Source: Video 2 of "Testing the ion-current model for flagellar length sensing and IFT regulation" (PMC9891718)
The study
The authors measure and manipulate calcium inside the flagella of the green alga Chlamydomonas reinhardtii, and measure the entry of intraflagellar transport trains, to test whether calcium could report flagellar length to the cell.

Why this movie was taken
It is the low-external-calcium condition, to be compared with untreated cells. The cell is a pf2 mutant expressing DRC4-GCaMP, a calcium sensor anchored to the axoneme along the whole flagellum (brighter when free calcium rises). The medium contains 1 mM EGTA, leaving about 150 nM free calcium. Live cells were filmed while regrowing flagella after pH-shock amputation, on poly-lysine-coated glass under agarose, which limits gliding. Single-channel TIRF microscopy, shown in greyscale in one panel; the bright lines are flagella. Taken at 20 frames per second and played in real time; the file repeats frames (about 350 distinct of 1050). No clock is printed. Scale bar 5 µm.

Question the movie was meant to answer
How does the GCaMP signal along the flagella behave over time when external calcium is chelated?

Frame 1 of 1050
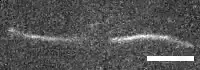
Two flagella of one Chlamydomonas cell extend in opposite directions from a dark gap, where the cell body probably sits beyond the shallow TIRF field. Each is an axoneme of microtubule doublets wrapped in membrane, and during regrowth intraflagellar transport (IFT) trains carry tubulin and other parts to the tip for assembly. DRC4 belongs to the nexin-dynein regulatory complex, which repeats along the doublets and is defective in pf2, so DRC4-GCaMP should occupy that vacant site and report calcium along the shaft.

In the ion-current model, a longer flagellum carries more calcium channels, admits more calcium, and so restrains IFT entry. Calcium normally enters down a steep gradient from the medium; EGTA, leaving about 150 nM outside, close to typical resting cytosolic levels, largely removes that drive. The test is whether calcium transients persist.

The visible lengths, roughly 8 to 9 µm, fall short of the usual 12 µm or so, consistent with partial regrowth. GCaMP is dim but visible along both shafts, weaker toward the ends, with no distinct local flare. This is probably baseline sensor fluorescence, though one frame cannot establish that. The brighter mid-regions and the difference between flagella may reflect distance from the glass rather than calcium.

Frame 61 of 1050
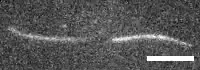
Both flagella hold a steady calcium level: DRC4-GCaMP stays dim along each shaft, with no flare that lasts or spreads along the axoneme. The grainy bright points change places from one moment to the next, as noise would, so they are not local calcium release. This interval covers only about two seconds, too short to conclude that EGTA has abolished transients. So far the record fits a weakened inward drive for calcium. The lasting glow does not mean calcium is high, since GCaMP has some fluorescence even with little calcium bound.

The flagella also keep their shape and position, so the cell neither beats them visibly nor glides. Adhesion and the agarose probably account for much of this. IFT trains, which typically move at about 2 µm/s, may be running, but they are unlabelled here, and regrowth over two seconds would be only about ten nanometres.

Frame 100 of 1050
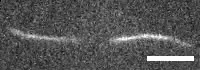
Neither flagellum raised its calcium in a sustained way over roughly another 1.3 seconds. DRC4-GCaMP keeps the same modest level along both shafts, and no brightening starts at the base or tip and travels along an axoneme. The faint ends nearest the cell body seem to lengthen and shorten by turns, but this is flicker at the limit of detection, because axonemes do not grow or shrink by visible amounts in so short a time.

Flagellar calcium elevations in Chlamydomonas kept in ordinary calcium are known from other work to come as discrete, sometimes sub-second rises, so the quiet so far is mildly informative. It fits channels that may still open but have little calcium outside to admit. A cell resting between transients would look the same, however, and about 3.3 seconds in total cannot separate the two. Both flagella also remain in place, with no visible beating or gliding.

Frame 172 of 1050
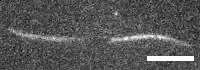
Both flagella stay at their baseline calcium level for roughly another 2.4 seconds, making nearly six seconds of quiet. DRC4-GCaMP flickers in fine grains along the shafts, including a brighter point in the proximal part of one flagellum now, but none grows or spreads along the axoneme. The two flagella also show no shared rise, as might be expected if the whole cell depolarised and opened channels in both membranes together. Nor does a rise enter from the base, so there is no sign of the cell body's own stores feeding calcium into the shafts.

In other work, Chlamydomonas calcium influx depends on channels in the flagellar membrane, including the voltage-gated CAV2, and each flagellum can raise its calcium independently of the other (PMC3555763). Here such channels could open and still pass little calcium, because EGTA has removed most of the gradient. That remains an inference, since closed channels would give the same steady signal.

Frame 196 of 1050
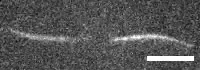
Both flagella remain at baseline calcium for roughly another 0.8 seconds, bringing the quiet record to about 6.5 seconds. The brighter point in the proximal part of one flagellum is gone within less than a tenth of a second, and neighbouring axoneme did not brighten as it faded. GCaMP sensors typically take a hundred milliseconds or more to release calcium, and DRC4 holds this one in place, so a real local rise should have faded over several camera frames. The point was therefore probably noise rather than a channel opening.

The same slow release makes the quiet more informative: even a brief influx large enough to load the sensor should leave a lingering glow, and neither shaft shows one. Small influxes could still be lost in the noise. One flagellum stays brighter than its partner throughout, which suits a fixed difference in sensor amount or closeness to the glass better than fluctuating calcium, though a steady difference in calcium is not excluded.

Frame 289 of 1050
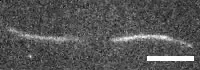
Both flagella stay at baseline calcium for about another 3.1 seconds, so the quiet record is now close to ten seconds. DRC4-GCaMP keeps its level along both shafts, and the grains that brighten in the outer part of the dimmer flagellum shift at random rather than growing or moving along the axoneme. Small bright points appear beside that flagellum, one about 1.4 µm from the shaft that comes and goes and another about 2 µm away that stays for roughly 0.3 seconds. They lie off the flagella, so they do not report axonemal calcium.

If transients occurred at random at a steady rate, ten seconds without one would argue against a rate of about one every two or three seconds, but not against one every ten.

The baseline shows no obvious downward drift either. Calcium in the shafts has probably already settled after chelation, with the small remaining leak balanced by pumps and exchange with the cell body. A sensor already near its floor would look equally flat, so a further fall in calcium could go undetected.

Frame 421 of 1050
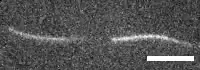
Both flagella hold close to their baseline calcium for roughly another 4.4 seconds, bringing the quiet record to about 14. DRC4-GCaMP in the dimmer flagellum drifts up by only about 5 to 8% for a few seconds and settles partway back, without a sharp onset. So small and slow a change could come from the flagellum moving slightly within the shallow TIRF field, though a slight calcium change is not excluded. Brief grains, including one in its proximal part, neither persist nor spread. It still drops to a much fainter stretch toward the cell body. It probably lifts from the glass there, so calcium entering from the base would be harder to detect until it reached the brighter shaft.

In other work on Chlamydomonas, gliding depends on external calcium: below about 1 µM, both the fraction of cells that glide and the pausing of IFT trains fall about tenfold (PMC3679542). The lack of gliding here therefore fits chelation as well as restraint by agarose, and little traction may be present to provoke influx. The untreated cells under agarose are the needed control. Nor can this record show whether IFT entry has changed.

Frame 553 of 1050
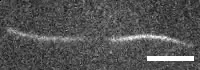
Neither flagellum shows a sharp calcium elevation over about another 4.4 seconds, making roughly 18 seconds near baseline. DRC4-GCaMP in the brighter flagellum swells by about 7% for some three seconds along most of its shaft, then falls back, and the dimmer flagellum loses about 6% at nearly the same time. Background light also slipped over this period, so a slight change in focus or in distance from the glass is probable, though a weak calcium change is not excluded. Brighter patches in the outer half of the dimmer flagellum turn up in different places without persisting or travelling. A rise of about 30% along a whole flagellum lasting a few tenths of a second should have been seen; weaker or very local ones could be missed.

If transients came at random, 18 quiet seconds would make a rate above about one every six seconds unlikely in this cell. The ion-current model predicts that with influx suppressed, the calcium brake on IFT should ease and more trains should enter, whatever the length. A dim, nearly flat sensor signal is compatible with the reduced influx needed for that test, but says nothing about whether IFT responded.

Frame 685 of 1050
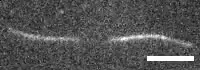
Both flagella remain at baseline calcium for about another 4.4 seconds, stretching the quiet to roughly 23. DRC4-GCaMP forms brighter patches in the proximal half of the brighter flagellum, but they shift back and forth without spreading or advancing steadily along the axoneme, and its partner does not brighten with them. They look like the usual flicker rather than calcium entering at the base.

One refinement to the earlier notes: EGTA removes most of the concentration gradient, but probably not all the inward drive, because Chlamydomonas membranes are typically strongly negative inside. What falls most is the supply of ions: ordinary culture medium holds hundreds of micromolar calcium, so about 150 nM would cut the influx through an open channel by a thousandfold or more. Channels could therefore still be opening here without loading the sensor. The quiet shows no detectable calcium rise, not that the channels are shut.

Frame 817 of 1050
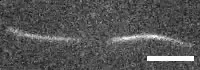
Both flagella remain at baseline calcium for about another 4.4 seconds, taking the quiet record to about 27 seconds. Small bright patches in the middle of the brighter flagellum rearrange without a lasting rise or steady movement along the axoneme, and the faint outer ends fluctuate without any net change in length. If transients came at random, this would make a rate above about one every nine seconds unlikely in this cell, at least for rises large enough to see.

DRC4-GCaMP is only about 2 to 4% dimmer than at the start, so bleaching is unlikely to be hiding transients. However, the glow shows only that the sensor is present; its ability to report a rise here rests on the comparison with untreated cells.

The quiet need not mean that assembly has stopped. Regrowth in Chlamydomonas typically adds a few tenths of a micrometre per minute at most, so even continued tubulin delivery by IFT would lengthen these axonemes by less than about 0.2 µm so far, too little to see.

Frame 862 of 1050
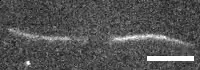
Both flagella remain at baseline calcium for about another 1.5 seconds, bringing the quiet record to almost 29 seconds. DRC4-GCaMP shows no lasting or spreading rise. The faint proximal stretch of the dimmer flagellum comes and goes within the usual flicker, so it does not show calcium entering from the base.

The one marked change is outside the axonemes: a compact spot, brighter than any seen so far, appears about 3 µm to the side of the dimmer flagellum and holds its place for at least 0.3 seconds. DRC4 anchors the sensor to the doublets, so this is not a flagellar calcium transient. It is probably a fluorescent particle arriving near the glass, as several fainter ones did earlier, although a shed membrane vesicle cannot be excluded. The neighbouring axoneme does not brighten with it. The spot shows that the recording has room to display a signal well above baseline, but not that the sensor in this cell can produce one.

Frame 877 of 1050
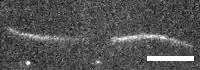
Both flagella stay at baseline calcium for another half-second, taking the quiet record to about 29 seconds. DRC4-GCaMP flickers along the shafts without any lasting or spreading rise.

The only new event is again off the axonemes: a second, fainter spot appears within about one camera frame and holds its place, about 2.5 µm to the side of the flagellar bases. The earlier spot has now stayed put for more than 0.8 seconds. Sudden appearance followed by immobility fits particles that land on the glass and bind it, at least briefly, and two in quick succession make a chance arrival of fluorescent debris more plausible than a cellular signal. The new spot could lie beneath the cell body, so a vesicle or other cell material near the glass is not excluded. In either case the sensor fixed along both axonemes does not brighten when it appears, so there is no sign that calcium entered the flagella with it.

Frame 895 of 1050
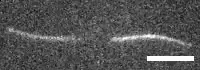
Both flagella remain at baseline calcium for another 0.6 seconds, bringing the quiet record to almost 30 seconds. DRC4-GCaMP keeps flickering along the shafts, but no bright point outlasts a camera frame or two or spreads along the axoneme.

The brighter off-axoneme spot, after holding its place for about 1.4 seconds, vanished within about one camera frame. The fainter one near the bases dimmed, recovered, dimmed again and is now barely detectable. The particles were probably bound only briefly, with the fainter one perhaps bobbing in and out of the shallow TIRF field. Blinking or bleaching of a few fluorophores is also possible. A calcium signal is less likely for the brighter spot, because GCaMP usually loses its glow over several frames as it releases calcium. The axonemal signal did not change as either spot faded, so the flagella took no detectable part in these events.

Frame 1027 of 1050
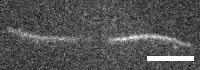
Both flagella remain near baseline calcium for about another 4.4 seconds, so the quiet record is now roughly 34 seconds, nearly the whole movie. DRC4-GCaMP in the brighter flagellum swells by about 5% for around three seconds, then declines by about 9%, while its partner does not follow. A change this gradual and small could come from the flagellum shifting slightly in the TIRF field; a weak calcium change is not excluded. The patches in its proximal half rearrange without building up or advancing along the axoneme. The fainter spot beside the bases flickers back on for about a quarter-second, as a particle tethered near the glass might. A faint spot beside the outer part of the brighter flagellum lies off the shaft and is probably noise or another particle, since the adjacent axoneme does not brighten.

If transients came at random, a detectable rate above about one every eleven seconds would now be unlikely in this cell. That is what scarce external calcium should produce: channels may open, but too few ions enter to load the sensor, and no release from the cell body takes their place. The record covers one cell at essentially one length, so it cannot show whether calcium scales with length. Attributing the quiet to EGTA depends on untreated flagella being active under the same agarose.

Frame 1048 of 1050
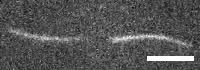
Both flagella end the movie near baseline calcium: these last 0.7 seconds bring the quiet record to about 35 seconds, with no lasting or spreading DRC4-GCaMP rise. The brighter flagellum finishes about 6% below its average, a small dip rather than a transient. Its proximal end looks broader and slightly brighter in the current frame, but that is a single camera frame within the usual flicker, and the record stops too soon to tell whether it would persist. Faint points over the probable cell-body region last no more than about one camera frame, and the spot beside the outer shaft is gone, so neither points to calcium entering the axonemes.

For this cell, the answer is a dim, nearly steady sensor signal without detectable transients. Chelation probably starves the flagellar channels of calcium, leaving pumps and exchange with the cell body to hold a low level. Whether that releases a brake on IFT needs train-entry measurements, ideally across flagellar lengths, alongside the untreated control.

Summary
The cell's two flagella lie in opposite directions on the glass, each about 8 to 9 µm long in view, which is consistent with partial regrowth. During regrowth, IFT trains carry tubulin to the tip. The ion-current model proposes that longer flagella admit more calcium, which restrains train entry. DRC4-GCaMP, fixed to the axonemal doublets, reports that calcium along the shaft.

Over about 35 seconds, the flagella hold a dim, nearly steady signal. Grainy flicker comes and goes, and each flagellum drifts by less than about 10% over several seconds, but no sharp rise appears, spreads from base or tip, or is shared by both flagella. Slight movement in the TIRF field could explain the drifts. EGTA probably leaves too few calcium ions outside for open channels to load the sensor, while pumps and exchange with the cell body hold a low level. Small spots come and go off the axonemes; the two most persistent, from about 28 to 30 seconds, bring no axonemal response. The flagella neither glide nor visibly beat, and any growth over this time would be too small to see. IFT is unlabelled here.

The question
With external calcium chelated, DRC4-GCaMP stays dim and flickers around a stable baseline, with no detectable calcium transients. Frames 1, 196, 553, 877 and 1048 show similar levels, and the frames between them agree. In the study's untreated cell (Video 1), the same sensor repeatedly rises, up to about three times baseline, often in one flagellum at a time, so its smoothed signal varies roughly tenfold more. The movie answers clearly for this cell: whole-flagellum rises of about 30% or more are absent for 35 seconds. It answers only partly for the condition, because weaker, very local or rare rises could be missed, and the sensor is never shown responding in this cell. The contrast with Video 1 supports EGTA as the cause, but it compares one cell with one. One cell at one length cannot test length dependence, nor does the movie show IFT entry; in another EGTA-treated cell (Video 7), trains still run outward at about 2.4 µm/s.

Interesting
1. One flagellum stays brighter than its partner throughout. Unequal sensor loading or distance from the glass is most likely; a lasting calcium difference is possible but weakly supported. The slow drifts raise the same doubt. A calcium-insensitive fluorophore on DRC4, imaged alongside GCaMP, would separate these.

2. Both flagella stay spread and in place without detectable calcium transients. In other work, gliding and IFT pausing fall about tenfold below 1 µM external calcium (PMC3679542), so chelation may stop gliding without releasing the flagella. Poly-lysine and agarose could also hold them passively, so confidence is low. Imaging on uncoated glass without agarose, with calcium chelated and then restored, would test this, ideally with labelled IFT trains to watch for pausing and traction.

3. Off-axoneme spots appear throughout. The two most persistent arrive within about 0.8 seconds of each other and fade by about 29.9 seconds (frames 851 to 895), the fainter flickering back at frames 903 to 909. Briefly bound debris is most likely; shed flagellar vesicles are possible, with low confidence. Cell-free medium would test for debris, and a membrane label would test for vesicles.

